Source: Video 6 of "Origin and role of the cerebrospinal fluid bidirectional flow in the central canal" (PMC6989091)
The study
The authors inject fluorescent nanobeads into the brain ventricles of zebrafish embryos about 30 hours after fertilisation, film the beads in the central canal of the spinal cord, and ask what moves the cerebrospinal fluid (CSF) there and what this does for transport and development.

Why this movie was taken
Most recordings in the study use paralysed embryos. Here the embryo is held in agarose without the paralysing toxin, so its body wall muscles can twitch spontaneously. The bright spots are 20 nm yellow-green fluorescent beads that act as tracers of the fluid; they also jiggle by Brownian motion. The embryo is probably wild type, though the caption does not say so. Single grey-scale panel, spinning disk confocal, 10 images per second, printed clock 0.0 to 29.7 s, replayed at 25 frames per second; some frames in the file are repeats. Scale bar 15 µm. The canal runs left to right; head and tail, back and belly sides are not labelled.

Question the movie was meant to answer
How do the beads in the central canal move over time in an embryo that is free to contract, and does their motion differ around a contraction?

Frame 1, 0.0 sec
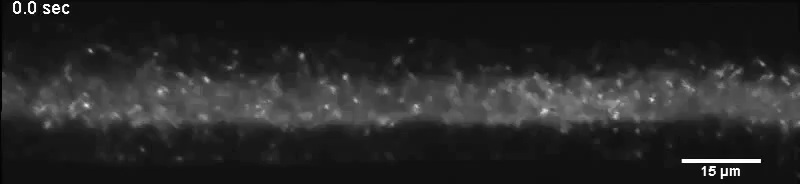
The central canal is a narrow, CSF-filled tube running through the spinal cord and continuous with the brain ventricles, where the beads were injected. Radial glia-like ependymal cells line it, and CSF-contacting neurons reach into it. At this age motile cilia beat within the lumen, most densely along the ventral floor plate. In paralysed embryos, tail-tilted ventral cilia drive fluid tailward, and because the tube is confined, fluid returns headward dorsally. This bidirectional flow speeds solute transport beyond diffusion alone. Here the trunk muscles can also contract, so the movie asks whether a twitch, probably by squeezing or bending the canal and ventricles, adds a brief displacement to the steady ciliary drive.

The tracer has already travelled from the ventricles into this stretch of canal and fills it continuously, as a band roughly 10 µm wide with individual bright spots over a haze, probably unresolved or out-of-focus beads. Sparse spots outside the band may be beads stuck to or held in surrounding tissue. The canal is straight and its bead-filled lumen is open along its length, with no visible sign of bending or constriction. A single frame cannot reveal flow direction or speed, nor separate flow from Brownian motion, and the unlabelled axes leave the ventral side unidentified.

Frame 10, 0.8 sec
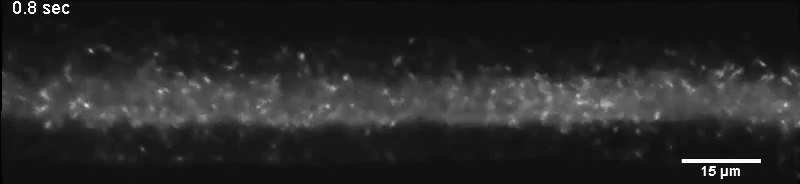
The canal is in its quiet state, with no sign of a twitch, and the CSF drifts slowly along it. The spots outside the lumen hold their positions and the canal walls neither shift nor narrow, so the body wall muscles have not visibly displaced this stretch. The fixed spots support the earlier idea that these beads are stuck or trapped in tissue, and many within the band, especially in its left half, also stay put, perhaps adhering to the lining.

Against these markers the free beads in mid-lumen, clearest right of centre, share a leftward drift of about 4-6 µm/s on top of their Brownian jitter, and no depth of the lumen shows a matching rightward stream. The speed resembles the few µm/s reported for cilia-driven flow in paralysed embryos (PMC6143598), so cilia could supply it, but there the flow splits into two opposed streams. A slow bulk flow left over from a twitch before the recording is another possibility. Either way, this drift is the resting baseline for comparison with a contraction.

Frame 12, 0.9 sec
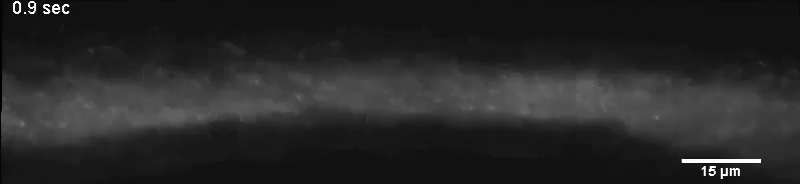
The body wall muscles have very probably contracted: within a single 0.1 s interval, the spinal cord bends and its straight canal becomes a shallow arch. Both ends of the canal's lower border swing downward by roughly 3–5 µm while the middle rises slightly, far faster than the ciliary drift seen at rest. The beads held in the surrounding tissue blur and fade along with those in the lumen, so the whole trunk is moving, not just the CSF. At this age, spinal motor neurons drive such spontaneous twitches, and fast muscle fibres could act on this timescale.

The loss of sharp beads probably reflects motion during exposure and a shift out of the focal plane, as expected if the agarose-held trunk also bends sideways or twists. For the same reason, the apparent widening toward the right end need not be true dilation. The lumen remains continuous, with no visible pinching shut. Bending could push CSF along the canal, but flow relative to the walls cannot be read here.

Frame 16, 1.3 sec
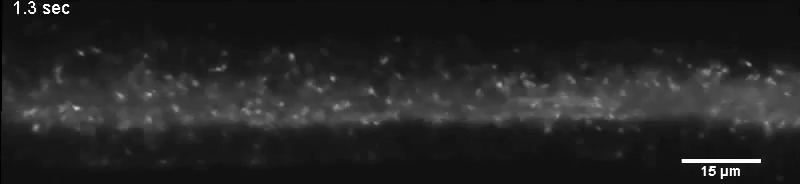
The twitch ends and the trunk springs back, so the whole event lasts about 0.4 s. The canal is still arched at 1.0 s, when nearly all beads are blurred, flattens through 1.1 and 1.2 s, and is nearly straight by 1.3 s with beads sharp again. Muscle relaxation probably lets the stiff notochord and the surrounding agarose restore the trunk's shape; antagonist muscles could also help.

As the canal straightens at 1.2 s, beads draw streaks several micrometres long, mostly along the body axis. Beads held in tissue outside the lumen streak too, so much of this is the spinal cord sliding lengthwise, not CSF flow alone. At 1.3 s the tissue beads are compact, yet faint streaks remain inside the lumen right of centre. CSF may briefly keep moving past the walls there, though image compression could leave a similar trace, and a streak does not show direction. The lumen returns to roughly its resting width, so the apparent widening was not lasting dilation.

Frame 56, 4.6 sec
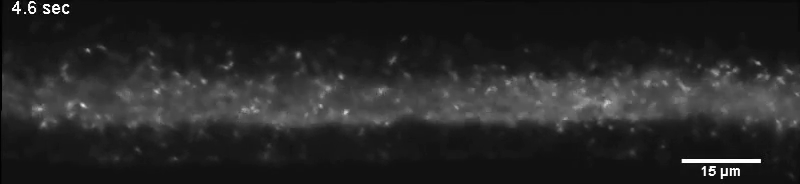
The twitch leaves the CSF streaming leftward past the canal wall for seconds, while the trunk creeps back to rest. Beads held in the tissue slide together rightward along the body axis, about 1 µm in the first 0.5 s, then about another 1 µm over the next 2.8 s, slowing steadily. This decay suggests viscoelastic settling of the trunk tissue and agarose, though slowly fading muscle tone is possible. The earlier 0.4 s therefore covers only the fast phase of the twitch.

Free beads in the lumen move the opposite way, so tissue settling cannot explain their motion. In mid-lumen right of centre the leftward shift is roughly 15 µm/s around 2 s, about 10 µm/s by 3 s and about 6 µm/s by 4 s, close to the 4-6 µm/s before the twitch. The lengthwise streaks at the start fit beads moving this fast during one exposure. Viscosity should stop fluid in so narrow a tube almost at once, so a flow lasting seconds must still be driven, probably by slow recoil or refilling of the canal and ventricles beyond this stretch. No opposed stream is resolved. The lumen stays open, and no second contraction is evident.

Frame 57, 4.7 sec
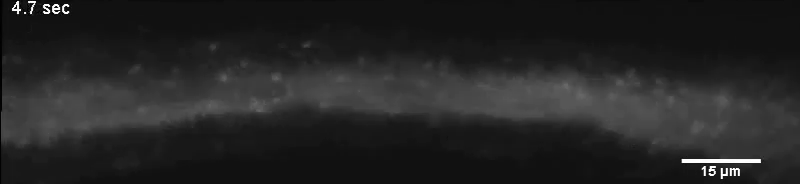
The body wall muscles have very probably contracted again, about 3.8 s after the first twitch began. Within one 0.1 s interval the spinal cord goes from straight to arched: the canal's lower border drops roughly 4–5 µm toward both ends and rises about 2–3 µm left of centre. The onset is as abrupt as before, from a canal that was still straight with sharp beads at 4.6 s, so no gradual change in the canal gives warning. Spinal motor circuits probably fire this burst, though two events do not establish a rhythm.

The arch bends the same way as the first, suggesting that the mounted trunk deforms reproducibly. This does not show that the same muscle side fired, because sideways bending could be largely hidden out of plane. Beads in the lumen and tissue dim and blur together, pointing to whole-trunk motion and focus loss rather than tracer leaving. The lumen stays continuous, but CSF displacement relative to its walls remains unreadable.

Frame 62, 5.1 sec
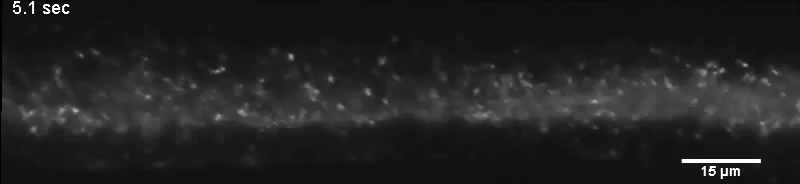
The muscles hold this second twitch briefly and then let go, and the spinal cord recoils within about 0.2 s. The canal stays arched by roughly 6-7 µm through 4.9 s, flattens to about half that at 5.0 s, and is nearly straight at 5.1 s. The fast phase again lasts about 0.4 s, as in the first twitch, which fits a short motor burst followed by elastic recoil of the trunk.

At 4.8 s the right part of the canal stays brighter than the rest, so the trunk probably tilts or twists out of the focal plane as well as bending. At 5.1 s beads are distinct again, but several, including some outside the lumen, form short oblique streaks, so the tissue is probably still settling. Many beads now lie above the hazy lumen, more likely because the focal plane has shifted than because tracer has leaked out. The lumen reopens to view without lasting constriction. Any CSF surge past the walls remains hidden by the trunk's own motion.

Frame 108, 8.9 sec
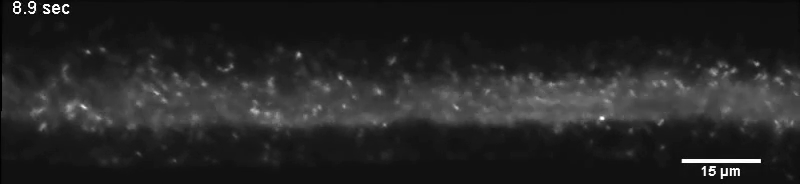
The second twitch again sends the CSF leftward along the canal, faster than at rest, while the trunk settles slowly and no third contraction is evident. Beads held in tissue slide together rightward by about 1-1.5 µm in 0.7 s, then only about 1 µm more, nearly stopping by 8.3 s. This slowing repeats the first recovery and fits viscoelastic settling of trunk and agarose. The many beads above the lumen persist and creep with the tissue, suggesting that they are trapped there rather than freshly leaked.

Within the lumen a bright bead or cluster near the upper wall, right of centre, runs about 28 µm leftward between 5.5 and 6.6 s (about 26 µm/s), then only 12 µm in the next 1.3 s (about 9 µm/s). Its neighbours behave alike: mid-lumen beads shift leftward at about 20 µm/s around 6 s and about 11 µm/s around 7 s, a slowing that no diffusing bead would share with the others. The fluid thus keeps flowing for seconds after the muscle lets go, against the direction of the tissue creep. Some beads still exceed resting speed after 8 s, so the faint streaks at 8.9 s fit flow that has not fully died away.

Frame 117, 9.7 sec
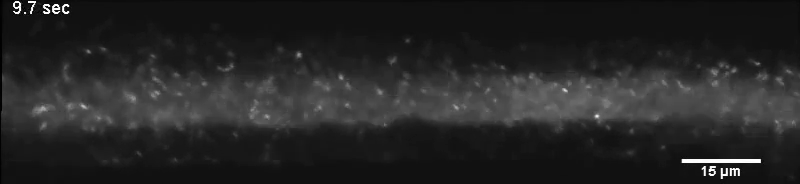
The trunk has essentially finished settling after the second twitch, but the CSF still drifts leftward. Beads held in tissue above and below the canal keep their places to within a fraction of a micrometre over 0.8 s, so motion in the lumen can be read directly against the walls. At 9.7 s beads lose a little sharpness, which may be the very first sign of another twitch.

Many spots within the band, especially in its left half, are equally fixed, probably stuck to the lining or lodged in nearby tissue. They report nothing about flow. The free beads, seen best in mid-lumen right of centre, move leftward at roughly 7-8 µm/s, some of them at nearly 20 µm/s, so the stream left by the twitch has weakened without quite returning to its starting speed. The bright bead at the lower wall, right of centre, creeps only about 1 µm leftward while its tissue neighbours stay still; slow near-wall flow or loose attachment could explain this. No opposed stream is resolved at either wall.

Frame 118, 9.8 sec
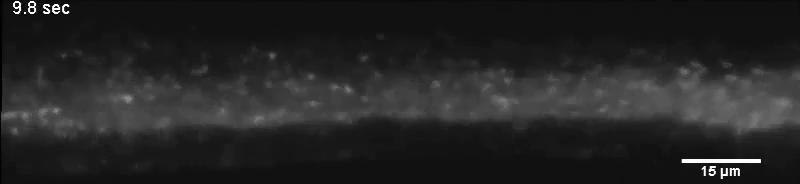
The body wall muscles have very probably started a third contraction, about 5.1 s after the second began. The earlier gap was about 3.8 s, so the spinal motor circuits are not firing at a fixed interval. A cord that was almost still at 9.7 s slides lengthwise within 0.1 s. Recognisable beads in the tissue along the whole field shift about 5 µm leftward together, probably because muscle shortening elsewhere pulls this segment along the body axis. The opposite, rightward creep after both earlier twitches now makes sense as slow recovery from such a pull.

The cord also arches the same way as before, but only by about 1–2 µm in the middle and at the ends, so this frame may catch an early phase or a weaker twitch. The beads beneath the canal fade, suggesting some movement out of focus. Identifiable beads in the upper part of the band shift by about the same distance as the tissue, so most of this motion is carriage with the cord, and any CSF surge past the walls remains unresolved.

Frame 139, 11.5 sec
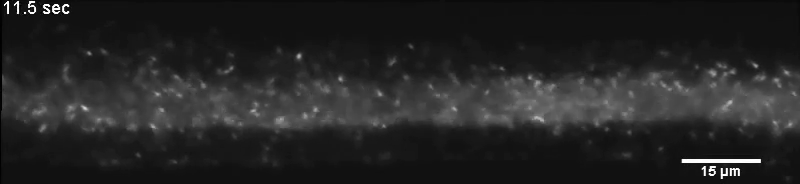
The third twitch is nearly over by 9.9-10.0 s: tissue beads have sprung back about 4-5 µm rightward and are sharp again. At 10.1 s the body wall muscles have very probably pulled again, only 0.3 s after the previous onset. The right end of the canal droops first and its beads blur; by 10.2 s the whole cord is blurred, both ends of its lower border lie about 4-5 µm low, and the tissue is displaced leftward. At 10.3 s oblique streaks mark the recoil, and by 10.4 s the tissue is sharp. Spinal motor circuits can therefore fire a close pair, not only isolated twitches. Tissue beads then creep less than 1 µm rightward.

Against these near-fixed markers, one bright spot, probably a bead cluster, runs about 18 µm leftward along the lower wall between 10.4 and 11.5 s. At a steady 16 µm/s it outpaces likely diffusion, moves against the tissue creep and starts as the cord recoils, so the twitches probably drive or boost it. Other free beads also move leftward, at about 10 µm/s or more, and none form a rightward stream. If the embryo lies head left and belly down, as in the labelled recordings of this study, this is headward flow along the ventral side, opposite to the known ciliary drive there. That is a guess, because this view carries no labels.

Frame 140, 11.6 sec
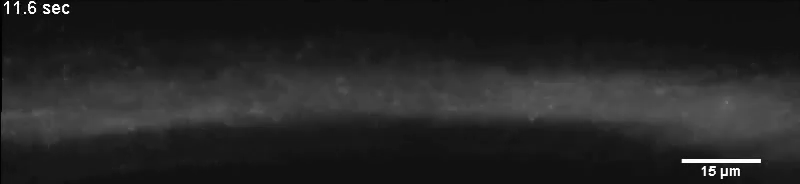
The body wall muscles have very probably contracted again, about 1.5 s after the pull at 10.1 s. Three events now fall within 2 s, after earlier gaps of about 4-5 s, so spinal motor output seems to come in clusters, although five events are too few to define a pattern. Within one 0.1 s interval the almost settled cord arches fully, as in the first two twitches: the canal's lower border drops roughly 3-5 µm toward both ends and rises about 1-2 µm near the middle.

Beads in the tissue and lumen blur and fade together, so the whole trunk is moving, probably partly out of focus. That could also explain the wider-looking right end, and the lumen remains continuous without pinching.

The fast leftward bead run followed the pull at 10.1 s and came before this one, beside nearly still tissue, so this contraction did not drive it. How the CSF moves past the walls during the arch itself cannot be read.

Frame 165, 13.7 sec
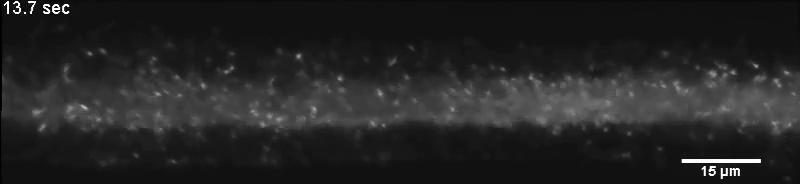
The fifth twitch ends more slowly than the first two and leaves a strong leftward CSF stream. The cord stays bent and blurred through 12.1 s, then is nearly straight with sharp beads at 12.2 s, so the fast phase lasts about 0.6 s. The trunk then settles as before: tissue beads creep a little over 1 µm rightward, most of it by 12.7 s, and almost stop by 13.3 s. No further contraction is evident, apart from a slight loss of sharpness at 13.7 s. The lumen is again open, without lasting constriction.

Against these markers, free beads in mid-lumen and toward the upper wall, right of centre, rush leftward at roughly 20-35 µm/s between 12.7 and 13.7 s, faster than after either of the first two twitches. Several tracks run side by side, so the fluid itself is moving. Three contractions in close succession may have added their effects. Near the lower wall the beads go the same way but more slowly. One bright bead or cluster there, left of centre, shifts about 3-4 µm leftward and then stays put, perhaps caught on the lining. No opposite stream appears along either wall, so the paired ciliary flow is either overridden or hidden.

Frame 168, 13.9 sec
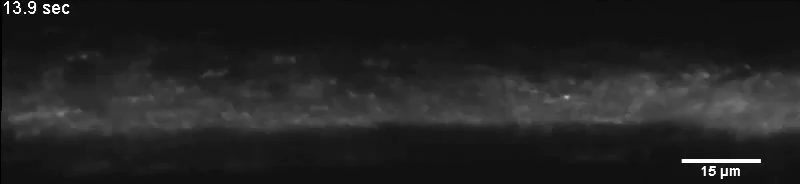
The body wall muscles have very probably contracted again, about 2.2 s after the last onset. The nearly settled cord arches within 0.1 s, in the same direction as before: at 13.8 s the canal's lower border is roughly 2-5 µm lower toward both ends. By 13.9 s the arch has already flattened by about half, so this spinal motor burst was probably briefer than those behind the first two twitches.

Recognisable beads in the tissue lie about 1.5 µm left of where they rested, repeating the leftward pull. They draw streaks about 4-5 µm long along the body axis, probably as the trunk springs back. Streaks inside the lumen are mostly similar, so carriage with the cord can explain them, and any CSF motion past the walls cannot be separated here.

One bead right of centre stays compact while its neighbours blur, perhaps because the twist brought a different depth into focus. The lumen remains continuous, without pinching.

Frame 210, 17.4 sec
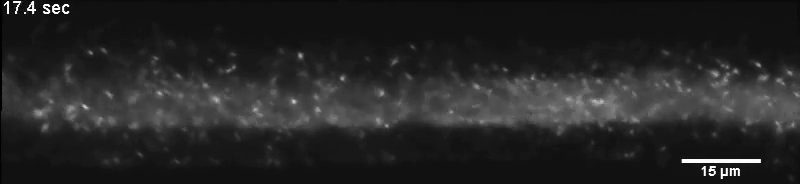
The sixth twitch ends and the CSF streams leftward through the canal for more than 3 s, the longest surge so far. The cord is nearly straight and its beads are sharp again at 14.0 s, and tissue beads then creep rightward by about 1.5 µm in 3.4 s, slowing as in earlier recoveries. No further pull is evident, and this smooth creep argues against one between samples.

Against these near-fixed markers, free beads right of centre move leftward as a group, at roughly 15-30 µm/s over the first seconds. One travels about 36 µm between 14.9 and 16.9 s, about 18 µm/s, and another about 28 µm between 16.2 and 17.5 s. Motion at this speed draws beads into the short streaks still visible at 16.3 s, so these streaks do mark flow. The stream is fastest in mid-lumen and slower toward both walls, as expected for pressure-driven flow through a tube, and no opposite stream shows. Cilia at rest gave only a few µm/s, so the run of closely spaced contractions is the likelier cause, probably through slow elastic recovery of the canal or ventricles outside the view. The lumen stays open.

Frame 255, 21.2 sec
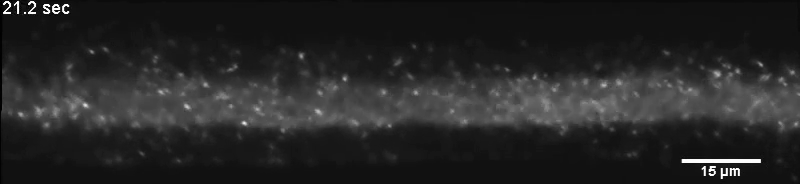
The trunk muscles stay silent while the leftward CSF stream slows, making this the longest pause so far, about 7 s since the last twitch began. Tissue beads creep only about 0.4 µm further rightward, so the trunk has essentially settled. The irregular gaps still suggest variable spinal motor output.

In mid-lumen right of centre, the free beads move leftward at about 16 µm/s until about 18.5 s, about 9 µm/s over the next 1.5 s, and about 6 µm/s by 21 s. One bright bead or cluster covers about 14 µm leftward between 17.4 and 18.1 s, then almost stops for a while, perhaps because it met slower fluid or touched the lining. The surge left by the burst of twitches therefore takes about 6-7 s to fall near its starting level. The tissue creep decays over a similar time, which fits one slow mechanical recovery behind both, though the link is a guess. Continuing motion in a still trunk needs no muscle at that moment; cilia may carry part of it. No opposite stream is resolved, and the lumen stays open.

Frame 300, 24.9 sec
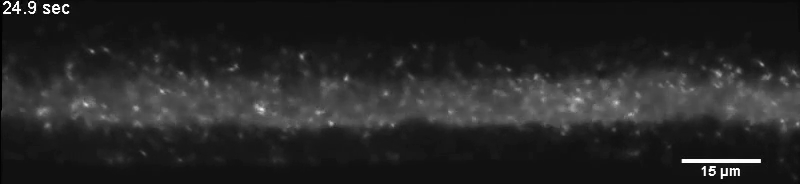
The trunk muscles remain silent, extending the pause to about 11 s since the last twitch began, and the CSF is back to a slow drift. Tissue beads beside the canal keep their places to within about 0.2 µm, so viscoelastic settling is essentially complete and the walls offer a stationary reference.

Against them the free beads still drift leftward together, at about 6 µm/s at first and about 4 µm/s by 24 s, with Brownian jitter now a large share of each bead's path. That equals the drift before the first recorded twitch, so the surge has run its course. A bright bead or cluster in mid-lumen right of centre lingers near one place at about 24 s and then moves slowly leftward. Left of centre, a bright spot stays nearly put from 23.7 s, perhaps caught on the lining.

The remaining drift could be ciliary. In paralysed embryos, however, cilia send fluid both ways at different depths, and here upper, middle and lower beads all lean leftward. A small residual bulk flow may still mask the weaker stream.

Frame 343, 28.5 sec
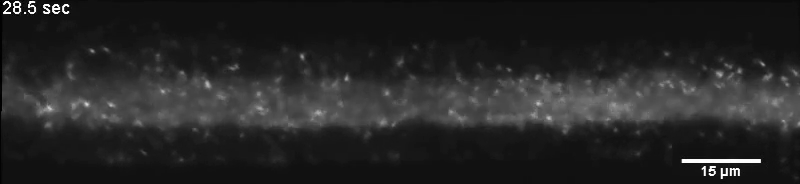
The trunk muscles stay silent, so the pause since the last twitch began has reached almost 15 s, about half the recording. Tissue beads keep their places, with none of the slow creep that would betray a missed contraction.

In this still canal the CSF keeps only its slow leftward drift, about 4 µm/s in mid-lumen right of centre and less near both walls and toward the left end, where many beads are fixed. The speed no longer falls, which suggests a steady drive such as cilia rather than a fading after-effect of muscle. Yet no rightward stream is resolved at any depth, so the two-way ciliary pattern known from paralysed embryos is not confirmed here; a focal plane that misses one stream could be the reason.

Near the left end, an arc of signal about 3 µm across with one bright spot keeps its shape throughout, probably beads held on the lining or by a cell that contacts the CSF. Spots beside it hover within 2-3 µm. A free 20 nm bead should diffuse farther, so these may be clusters or loosely tethered beads.

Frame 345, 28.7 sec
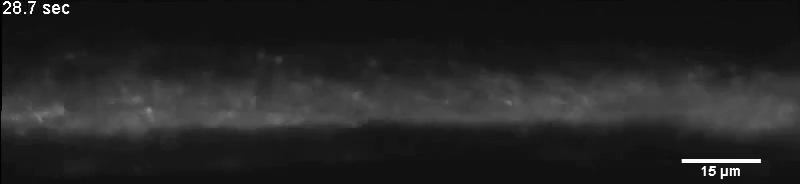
The body wall muscles have very probably contracted again, ending a silence of nearly 15 s. The embryo therefore kept its ability to twitch throughout the pause, which fits spinal motor circuits that were simply quiet. Counting both pulls of the close pair at 9.8 and 10.1 s, this is the seventh event.

By 28.6 s the motionless cord has arched the same way as before, its lower border dropping about 2-4 µm toward both ends and rising about 2 µm in the middle. By 28.7 s the arch has flattened by about half, so recoil starts as early as after the 13.8 s twitch, suggesting another brief motor burst.

Some spots are distinct again toward the left while the right end remains hazy, so the trunk probably still tilts or twists out of focus. The lumen stays continuous. The canal was still and the CSF drifting slowly just before this twitch, which makes it a clean test of what a contraction does, but beads in lumen and tissue blur together here, leaving CSF displacement past the walls unreadable.

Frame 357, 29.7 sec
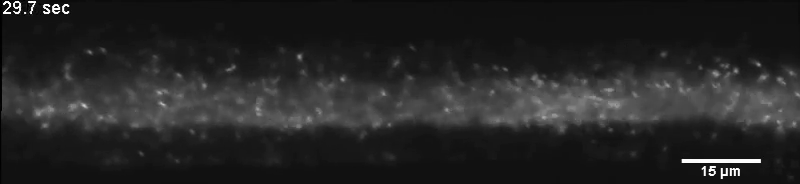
The seventh contraction speeds up the CSF again while the trunk recovers. The cord is nearly straight but still blurred at 28.8 s, and by 28.9-29.0 s tissue beads are sharp, so the fast phase lasts roughly 0.3-0.4 s. Tissue beads then creep together about 0.5 µm rightward by 29.7 s, most quickly at first. That repeats the viscoelastic settling seen earlier, even after a long rest.

Against these markers, mid-lumen beads right of centre stream leftward at roughly 15-20 µm/s just after the recoil and about 8-10 µm/s by 29.7 s, where some still form short streaks beside compact tissue beads. Just before this twitch the same region drifted at about 4 µm/s, so the contraction raised the flow several-fold within half a second, and the rise is already fading.

Across the recording, twitches briefly carry cord and beads together, leave the lumen open, and are followed by seconds of faster leftward flow. This matches the study's statement that body movements transiently increase CSF flow. What happens during the arch itself stays hidden by blur.

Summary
The central canal carries CSF through the spinal cord. In paralysed embryos, cilia drive opposed streams along its ventral and dorsal sides, at a few µm/s (PMC6143598). Here the canal stays filled with tracer, and free beads drift leftward even when the trunk is still, so CSF motion does not need muscle at that moment.

The trunk very probably twitches seven times, with first clear signs at 0.9, 4.7, 9.8, 10.1, 11.6, 13.8 and 28.6 s. Most twitches arch the cord within 0.1 s and recoil within about 0.2–0.6 s; the 9.8 s event is mainly a lengthwise pull. Tissue beads then creep about 0.5–2 µm rightward over seconds, probably viscoelastic settling of trunk and agarose. They end within about 0.5 µm of their starting places, and no lasting constriction appears. As the tissue creeps back, CSF streams the other way, leftward, at about 10–35 µm/s in mid-lumen right of centre, slowing over seconds.

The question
The movie answers it: bead motion differs clearly after a contraction. At rest (0.0–0.8, 23.5–28.5 s), free beads drift leftward at about 4–6 µm/s with Brownian jitter. During contractions, beads in lumen and tissue shift, streak or blur together, so flow past the walls cannot be read. Once the tissue is sharp again, flow is several times faster: about 15 µm/s near 2 s, 20–26 µm/s near 6 s, 20–35 µm/s at 12.7–13.7 s, 15–30 µm/s at 14–17 s and 15–20 µm/s at 29 s. It decays in about 2–3 s after the first twitch and about 6–7 s after the burst that ends at 13.8 s. No opposed stream is resolved, although the study's paralysed recording shows two. Muscle as the cause rests on timing, repeated after a long rest; the drive probably lies outside the view.

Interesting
1. All readable surges run leftward, in the same direction as the tissue pull. Viscosity should stop the fluid at once, so slow elastic recovery or refilling of canal and ventricles may keep pushing it. In a second contracting embryo from this study, flow after twitches goes either way, so direction may depend on how the trunk bends. The flow is well supported, its drive is a guess. Test: film ventricles and canal together at higher speed with labelled head and tail, and repeat after blocking the canal.

2. Six twitches fall in the first 14 s, then almost 15 s of silence follow. Spontaneous spinal activity is usually rarer than one event per 10 s at 26–29 hours (PMC3525839). Near 30 hours a light flash evokes tail contractions followed by a refractory silence (PMC12338983), so the imaging laser might contribute. Timing is well supported, cause speculative. Test: longer recordings with varied light and dark periods, plus motor neuron calcium imaging.

3. The cord arches the same way in the clear bends. CSF-contacting neurons respond to active and passive bending in zebrafish larvae (PMC4786674), and here each bend is followed by faster flow, a possible second stimulus. Reproducibility is fairly certain, sensing is a guess. Test: combine fast volumetric tracking of cord and beads with calcium imaging of these neurons.

